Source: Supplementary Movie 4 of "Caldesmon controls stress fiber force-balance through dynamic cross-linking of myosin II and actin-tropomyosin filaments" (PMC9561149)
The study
The authors ask what Caldesmon, a protein that binds both actin and myosin II, does in the contractile actin-myosin bundles (stress fibers) of cultured human osteosarcoma (U2OS) cells. They compare wild-type cells with CRISPR/Cas9 Caldesmon knockout cells. The stress fibers they distinguish include transverse arcs, dorsal stress fibers and ventral stress fibers.

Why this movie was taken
It is the wild-type control of a pair, the other movie being a knockout cell. One wild-type U2OS cell, transfected with GFP-Lifeact 24 h before seeding, is on an unpatterned fibronectin-coated dish, so its shape is not constrained. Green is GFP-Lifeact, which labels actin filaments. Single panel, one channel, spinning disk confocal imaging system. One frame every 10 s for about 30 min (180 frames; clock printed at top left, 00:00:00 to 00:29:50). Scale bar 10 µm.

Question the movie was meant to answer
In a wild-type cell, do the actin bundles, in particular the transverse arcs, change position, arrangement or thickness over 30 min, and if so how?

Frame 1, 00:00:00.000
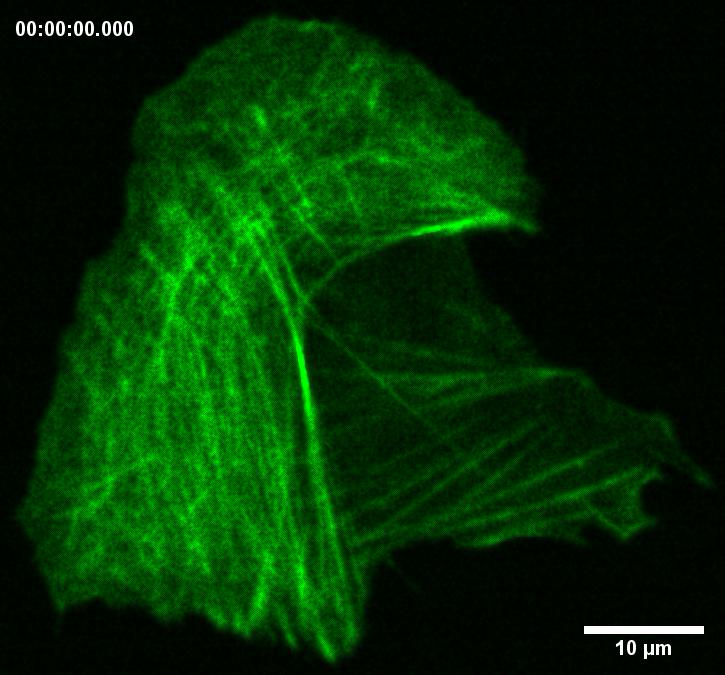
This U2OS cell builds its contractile skeleton from actin filaments, crosslinkers and myosin II, and Lifeact reports only the actin. In migrating U2OS cells, earlier work shows that dorsal stress fibers elongate from focal adhesions near the leading edge and are not themselves contractile. Transverse arcs assemble from lamellipodial and lamellar actin and myosin, lie parallel to the edge and flow inward, pulling on the dorsal fibers they cross. Arcs fuse on the way and mature into ventral stress fibers anchored at both ends (PMC4714978). Caldesmon, which binds actin and myosin II, could influence that flow or fusion; this wild-type cell sets the baseline.

The cell is already spread and polarized, with a broad, actin-rich lamella curving around its convex side, probably the front. Within it, many fine, closely spaced bundles run roughly parallel to the edge, as transverse arcs should, and a few short bundles cross them at an angle, likely dorsal fibers. At the inner border of the lamella, actin is gathered into a much thicker bundle, perhaps the product of earlier arc fusion. A second bundle forks from it and curves along the border of the upper lamella, reaching the cell edge only at its bright outer end, where the concave edge begins. The dimmer cell behind both is crossed by straighter fibers running to the pointed rear margins, probably ventral fibers under tension. Adhesions and myosin are unlabelled, so these identities rest on geometry, and flow cannot yet be judged.

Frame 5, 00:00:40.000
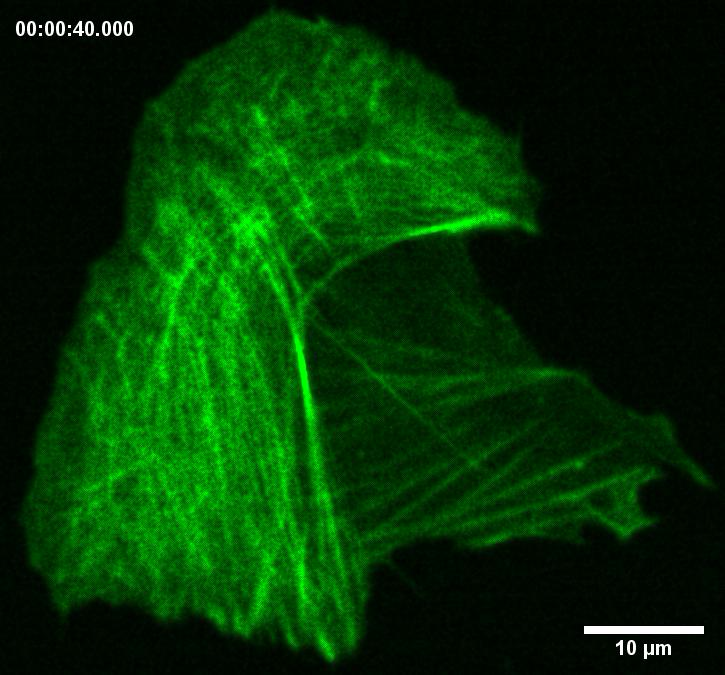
The contractile network holds its layout over these 40 s while the actin at the front keeps turning over. The thick bundle at the inner border of the lamella, the curved bundle that forks from it and the straighter fibers reaching the rear margins keep their paths and attachment points, as expected if crosslinked, load-bearing bundles are held near force balance. The arcs shift by no more than about 0.2 µm, too little to call a step or a fusion. That does not rule out flow: in other migrating cells arcs typically move a few tenths of a micrometre per minute, so the shift expected here is close to the resolution limit.

The finer lamellar actin changes more, its small bright patches rearranging among the persistent bundles, though noise contributes. The edge does not advance as a whole. Its apex creeps out by about 0.3 µm, probably by local actin assembly, while the flank nearer the concave side pulls back by almost 1 µm and leaves a thin spike standing. Because the edge withdraws around it, the spike may be a retraction fiber as much as a filopodium.

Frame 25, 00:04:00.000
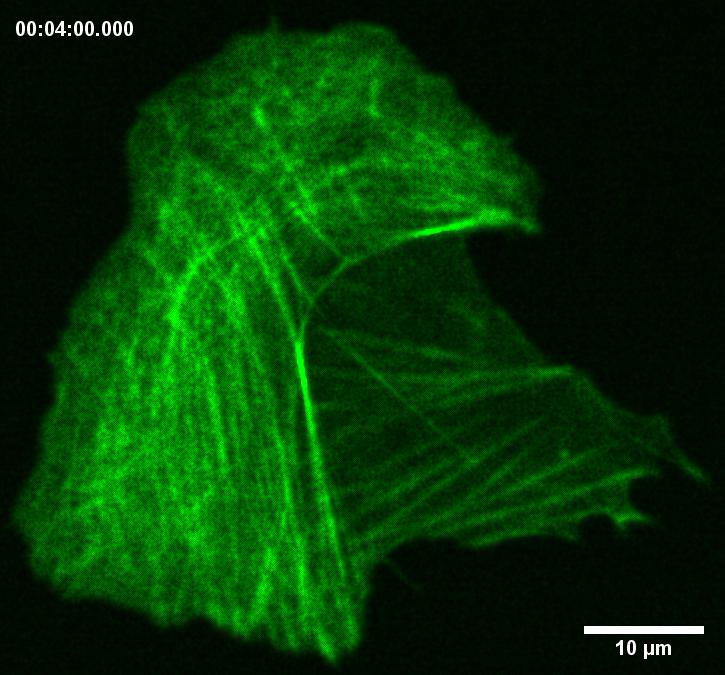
The arcs are now visibly flowing inward, and the network is remodelling where its bundles meet. Across the lower lamella, neighbouring arcs have each moved roughly 0.4–0.7 µm away from the edge since 00:40, about 0.1–0.2 µm per minute, and the inner arc of the upper lamella follows at a similar rate. The thick inner bundle stays still, so the arcs approach a nearly fixed structure, as expected if myosin pulls the lamellar network in while that bundle is held at its ends.

One oblique fiber in the upper lamella, probably a dorsal fiber, remains joined to the curved bundle, which is bent there into a small Y. The junction slides by somewhat under 1 µm, and the kink suggests that the fiber carries tension. The fork where the curved bundle meets the thick one moves roughly 1.5–2 µm along the latter, probably because linked strands peel apart or rebalance under myosin pull. Further out, patchy actin links into a continuous curved bundle spanning both parts of the lamella, consistent with alignment and fusion of arc segments.

The convex edge advances in places and withdraws in others, and the rear tips pull back slightly while the fibers behind them persist.

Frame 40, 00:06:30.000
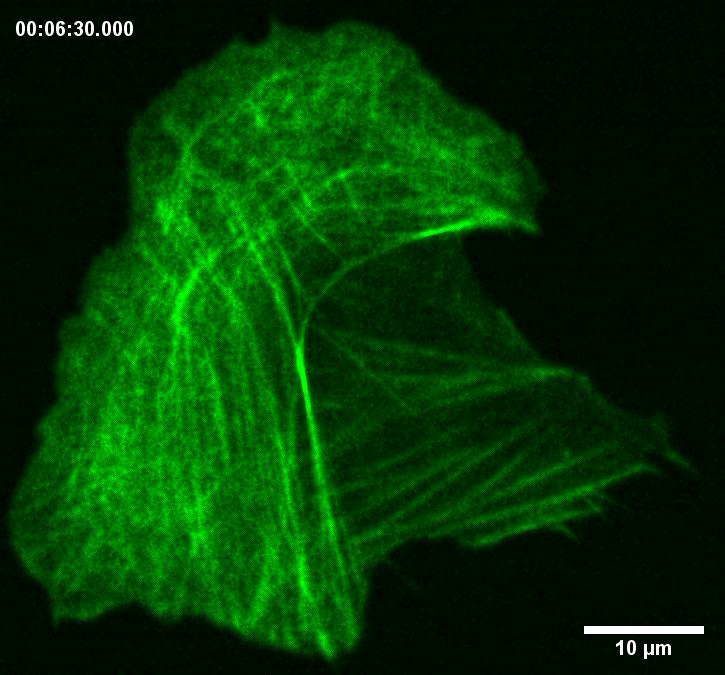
The cell is condensing loose lamellar actin into arcs while contraction releases part of its rear. In the upper lamella, a faint curved band becomes a continuous bundle parallel to the edge, its outer stretch clearest by the end. Deeper in, the inner arc sharpens and shifts inward by about 0.4 µm, and most lower-lamella arcs keep pace at roughly 0.1–0.25 µm per minute, slowing next to the stationary thick bundle. This fits myosin-driven alignment of short filaments within a steady inward flow.

The oblique fiber is still attached to the curved bundle and still bends it into a Y. Their junction slides about another 0.5 µm toward the outer end of that bundle, so the link moves with the network without breaking. The fork on the thick inner bundle advances only slightly.

At the rear, the hooked lower tip shortens slowly, then withdraws about 3 µm in total, roughly half of it or more in the last 30 s, leaving thin strands. That late acceleration suggests that adhesions failed under load. Neighbouring ventral fibers remain, while the lower front corner extends roughly 2 µm.

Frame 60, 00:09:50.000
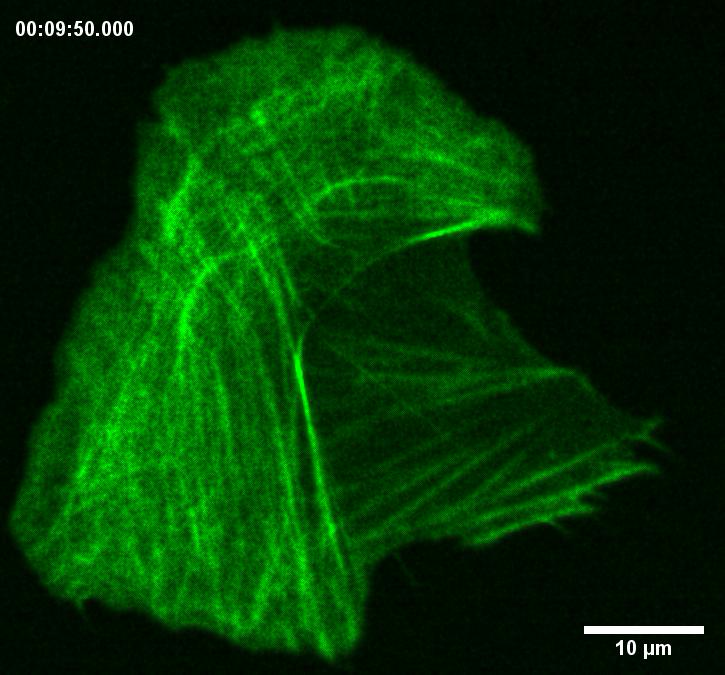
The cell keeps drawing its arcs inward and loses two of the links that held its inner border. The inner arc of the upper lamella becomes brighter and more compact and moves roughly 0.8 µm away from the edge, a little faster than before at about 0.25 µm per minute, while the thick bundle at the junction of the two lamellar regions shifts inward by about 0.5 µm. This fits the slow retrograde flow known in migrating cells.

The middle of the curved bundle thins and dims, suggesting lost filaments, whereas its anchored outer segment stays bright. From about 09:00 the oblique fiber's end draws away from it and the Y straightens, so that coupling is failing. A thin straight fiber running from the fork toward the rear also loses its hold after about 08:50, and its free end shortens by some 2–3 µm. Rupture or disassembly could explain either loss.

In the lower lamella, oblique bundles near the front corner persist, and a long bundle running parallel to the edge forms across their outer ends from about 07:10. Myosin is probably gathering and aligning network filaments into a new arc, while dimmer, looser actin remains outside it.

The upper flank and lower front corner withdraw, while rear strands retract about 2 µm and neighbouring ventral fibers persist.

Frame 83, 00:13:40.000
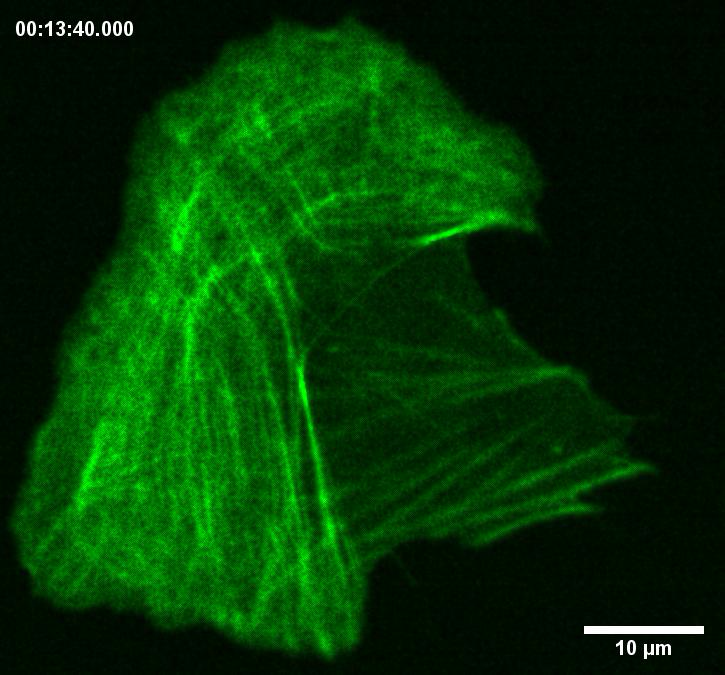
Arc flow continues across much of the front, although moving inward does not make every arc thicker. The upper lamella's inner arc shifts about 1 µm away from the edge, flattening as it becomes dimmer and less continuous. The arc capping the lower lamella and the bundles outside it follow by roughly 0.5–1 µm. This shared inward direction supports actomyosin-driven flow at about 0.15–0.3 µm per minute, with filament loss or remodelling in the upper arc.

The curved bundle's middle thins further and straightens from its fork to its bright anchored segment. The oblique fiber's tip now curves alongside it with a clear gap between, so their link has been lost. A straight, faint strand can still carry tension. The thin fiber released from the fork retreats several more micrometres toward the rear by about 12:00, briefly with a bright tip, as if a fiber under tension had given way and its filaments gathered at the free end.

In the outer lower lamella, diffuse actin brightens, then sharpens late into a short bundle, probably by filament alignment. One rear tip retracts about 2 µm, much of it after 13:00, leaving a faint strand and suggesting adhesion release while neighbouring ventral fibers hold. The front fills the notch on its flank but withdraws at its upper shoulder.

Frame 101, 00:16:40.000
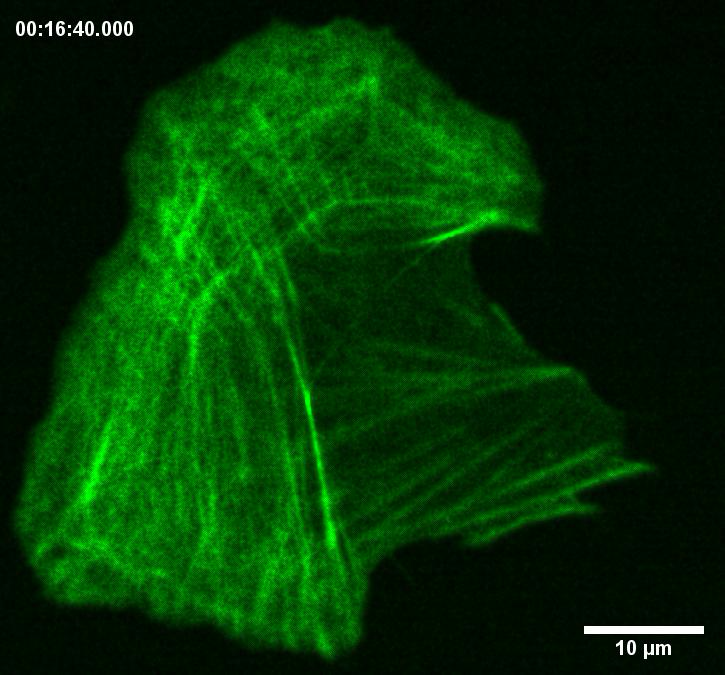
The cell is turning scattered arc pieces into a longer contractile bundle while the old curved bundle fails. The upper lamella's inner arc becomes continuous and now spans from the junction of the two lamellar regions to the bright anchored segment beside the concave edge. End-to-end joining of segments by actomyosin probably explains this better than uniform thickening, and the arc keeps moving inward by about 0.7 µm. Meanwhile the old middle strand almost disappears, and its fork slides steadily by 2.5–3 µm along the thick inner bundle, which is left visibly thinner where the fork has passed. The two seem to unzip, so load may be shifting to the new arc.

Nearer the upper front, actin forms a band that peaks outward where a short, nearly radial fiber meets it, as if an arc were held back by an adhesion-linked dorsal fiber.

In the lower lamella, the short outer bundle sharpens from a diffuse band to about 1.3 µm wide and persists. Around 14:40 a curved band appears across the front corner and stays, which favours a new arc over a passing ruffle. Rear anchors mostly hold, suggesting a quieter phase there.

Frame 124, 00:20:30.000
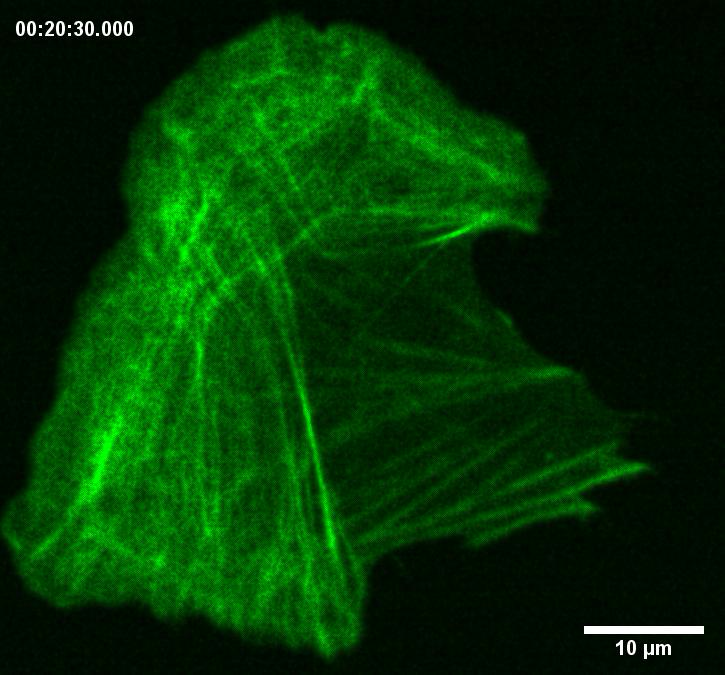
The cell is moving its load onto younger arcs and tying them to fibers that look anchored. In the outer lower lamella, the short bundle grows about a third brighter and slightly broader while shifting inward by only about 0.3 µm. A thin fiber between its outer end and the front corner straightens, so the two form one line. This suggests a dorsal fiber coupling to a contractile arc, with tension straightening their link. The band across the front corner persists and moves about 1 µm inward from the edge, as an arc should. The corner itself advances about 1 µm, mostly in the last 40 s.

In the upper front, the arc still bends outward at the radial fiber while its flank condenses into a long, straight bundle, supporting local tethering. The deeper arc moves inward by almost 1 µm and flattens toward the anchored segment.

The old curved strand no longer visibly reaches the thick inner bundle, whose kink relaxes into a smoother line. That strand was therefore probably still pulling until it thinned or detached. The thick bundle stays in place but loses over a third of its contrast along the stretch the fork has just passed, as if it had been partly made of the departed strand. Rear ventral fibers mostly hold, so remodelling remains concentrated in the lamella.

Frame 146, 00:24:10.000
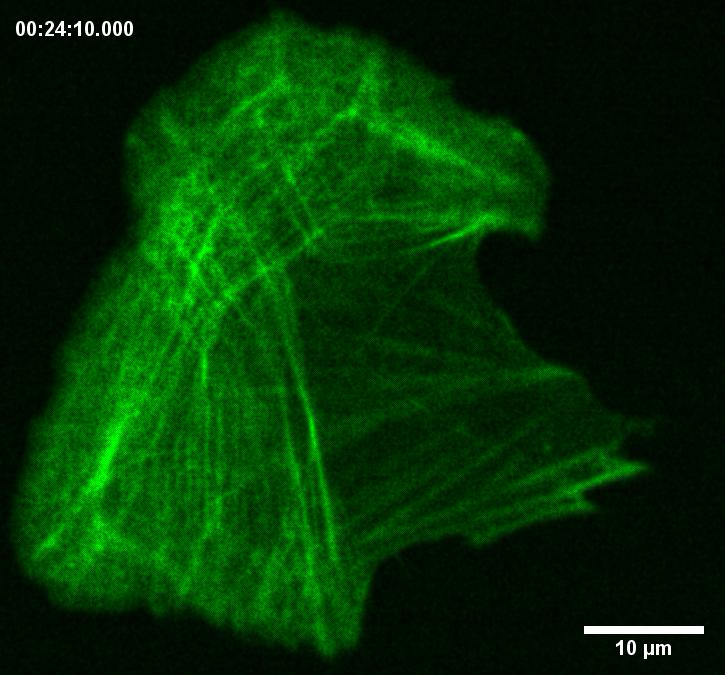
The cell is drawing its arcs inward together while radial fibers stay attached to them, so actin flow appears coupled to fiber growth. In the upper lamella, the outward-bent arc sharpens into a V and its apex moves about 1.5 µm inward, roughly 0.4 µm per minute. The radial fiber at that apex lengthens while its outer end barely moves. A dorsal fiber growing at a fixed adhesion would do this, yielding slowly instead of stopping the arc. Such growth runs at about 0.25 µm per minute in other U2OS cells (PMC4714978), so stretching could also contribute.

Deeper in, two thin, parallel radial fibers remain clear links between the upper lamella and the inner arc, whose junction with them shifts about 0.6 µm inward. Such links could pass arc tension toward the front. At the other end of that arc, the old anchored segment dims by about a third and starts to fan into strands, and the thick inner bundle also weakens without moving.

The lower outer bundle moves inward by about 0.3 µm and aligns with fine bundles running toward the junction of the two lamellar regions, probably lengthening the contractile arc. The nearby front corner withdraws about 1 µm, undoing its recent advance. Rear ventral fibers hold, providing stable anchorage.

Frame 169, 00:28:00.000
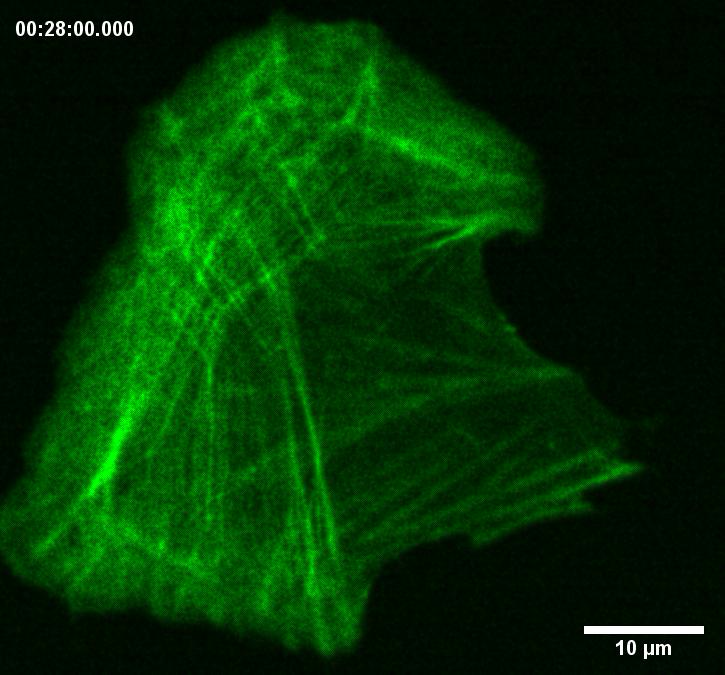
The cell keeps pulling its arcs inward, and one is growing stronger while others lose cohesion. In the outer lower lamella, the arc bundle becomes brighter, tighter and longer toward the junction of the two lamellar regions, while its corner end hardly moves and the straight fiber to the front corner stays in line. Myosin is probably recruiting and aligning filaments against this anchorage. The arc across the front corner drifts inward, and the corner itself advances about 1 µm, mostly late.

In the upper front, the V's apex moves inward by roughly another 1 µm while the radial fiber lengthens and shows two strands, again favouring dorsal-fiber growth coupled to flow. The paired radial fibers behave differently: they shift inward about 0.5 µm together with the inner arc and keep roughly the same length, as if carried by the flow. Beside them the inner arc dims, so its earlier joining was not permanent there, but its stretch near the concave edge stays sharp and slightly brightens. Below that stretch, the old anchored segment fans further into thin strands.

Near the lamellar junction, converging bundles form a sharper Y that slides about 1 µm inward, as if zipping together. Rear anchors hold.

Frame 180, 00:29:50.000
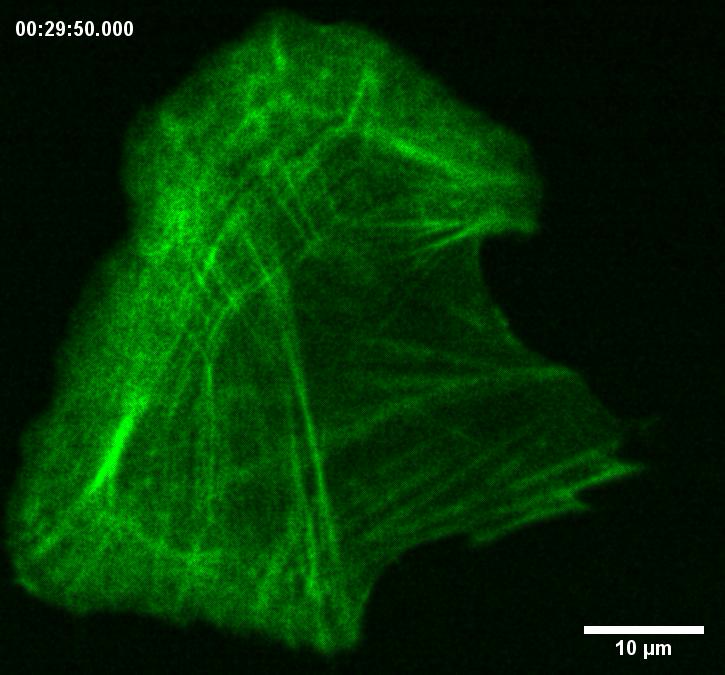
The cell ends the movie strengthening established arcs, with little new inward travel, and condensing actin into radial links. The outer lower-lamella arc becomes slightly brighter while staying in place over these 110 s, consistent with filament recruitment or tighter packing against stable anchorage. The straight link toward the front corner persists, while the corner changes shape: its outer flank withdraws by at least half a micrometre and its lower side extends by about 1 µm. The edge thus fluctuates largely independently of the bundle behind it.

In the upper front, the V's apex nearly holds while its inner limb sharpens. Its radial fiber again reads as one main strand, so the split noted earlier did not last. Near the front apex, a faint radial streak of actin tightens and brightens into another short bundle, possibly a young dorsal fiber. The inner arc stays faint beside the paired radial fibers but sharp nearer the concave edge, showing selective loss.

Over 30 min, this wild-type cell's arcs moved inward by several micrometres, slowing near the stationary thick inner bundle, some thickening or joining and others dispersing, while most rear ventral fibers persisted.

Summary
The cell assembles lamellar actin into arcs that myosin II, unlabelled here, presumably pulls inward. Radial fibers, probably dorsal fibers anchored by adhesions, cross and tether the arcs, while straight ventral fibers hold the rear. At the start, the lamella held many fine bundles parallel to the edge, with a thick bundle at its inner border and a curved bundle forking from it. Little moved in the first 40 s, but arc drift was measurable by 04:00 and continued to about 28:00 at roughly 0.1–0.3 µm per minute, slowing toward the thick inner bundle, which stayed in place. Rear tips retracted, one quickly near 06:30. Around 09:00 the curved bundle lost its oblique side link and a thin fiber broke away from its fork. The bundle then thinned and lost its visible link to the thick one by 20:30, while segments of the upper inner arc joined around 16:40. A new arc appeared across the front corner around 14:40 and lasted. From 20:30 to 28:00, the radial fiber at the V lengthened as its arc moved inward, and an outer lower-lamella arc brightened until 29:50. The upper inner arc faded beside the paired radial fibers after 24:10. Most rear ventral fibers persisted.

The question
Yes, the bundles change in all three respects, but unevenly. Position: most arcs flow inward by 3–5 µm over the movie, the upper inner arc by about 4.7 µm between 00:00 and 24:10, while the thick inner bundle moves less than 1 µm. Arrangement: fine arcs condense, align and join, and the arcs nearest the thick bundle close up on it; some joined arcs later fade (compare 16:40, 24:10 and 29:50). Thickness: the outer lower-lamella arc condenses and nearly doubles in peak brightness from 13:40 to 29:50, staying about 1.3–1.6 µm wide after 16:40. The curved strand, the thick inner bundle and parts of the inner arc weaken, so strengthening is local. Whole-cell signal falls only about 10% from its early plateau, but the inner lower lamella loses almost half, so actin is redistributed or its bundles dispersed there, though focus may contribute. The movie answers position and arrangement clearly and thickness only partly, because Lifeact brightness is not bundle thickness. One wild-type cell cannot show what Caldesmon contributes; arcs also drift inward in the paired knockout cell, so that comparison must be quantitative.

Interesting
The outer lower-lamella arc strengthens most while moving only about 1.3 µm from 13:40 to 29:50, more slowly than the upper inner arc (2.3–2.9 µm). Its line with the corner fiber suggests that anchorage favours thickening over travel, perhaps an early step toward a ventral fiber. Confidence is moderate. Imaging myosin light chain and paxillin, then cutting the corner fiber by laser, would test this.

One radial fiber lengthens while its outer end stays nearly fixed and the attached arc bends into a V (20:30–28:00), whereas two deeper radial fibers are carried inward at nearly constant length after 24:10. Arc flow may pace dorsal-fiber growth only where a fiber is anchored. Coupling is fairly certain; growth rather than stretching is less so. Photobleached marks along the fiber would separate them: new actin added at the adhesion moves marks inward together, whereas stretching spreads them apart.

The curved bundle fades as its fork slides, the thick bundle weakens where the fork has passed, and a neighbouring arc becomes continuous (13:40–20:30). Bundles may unzip and pass load between them, but timing alone is weak evidence. Laser-cut recoil and traction-force microscopy could measure this.

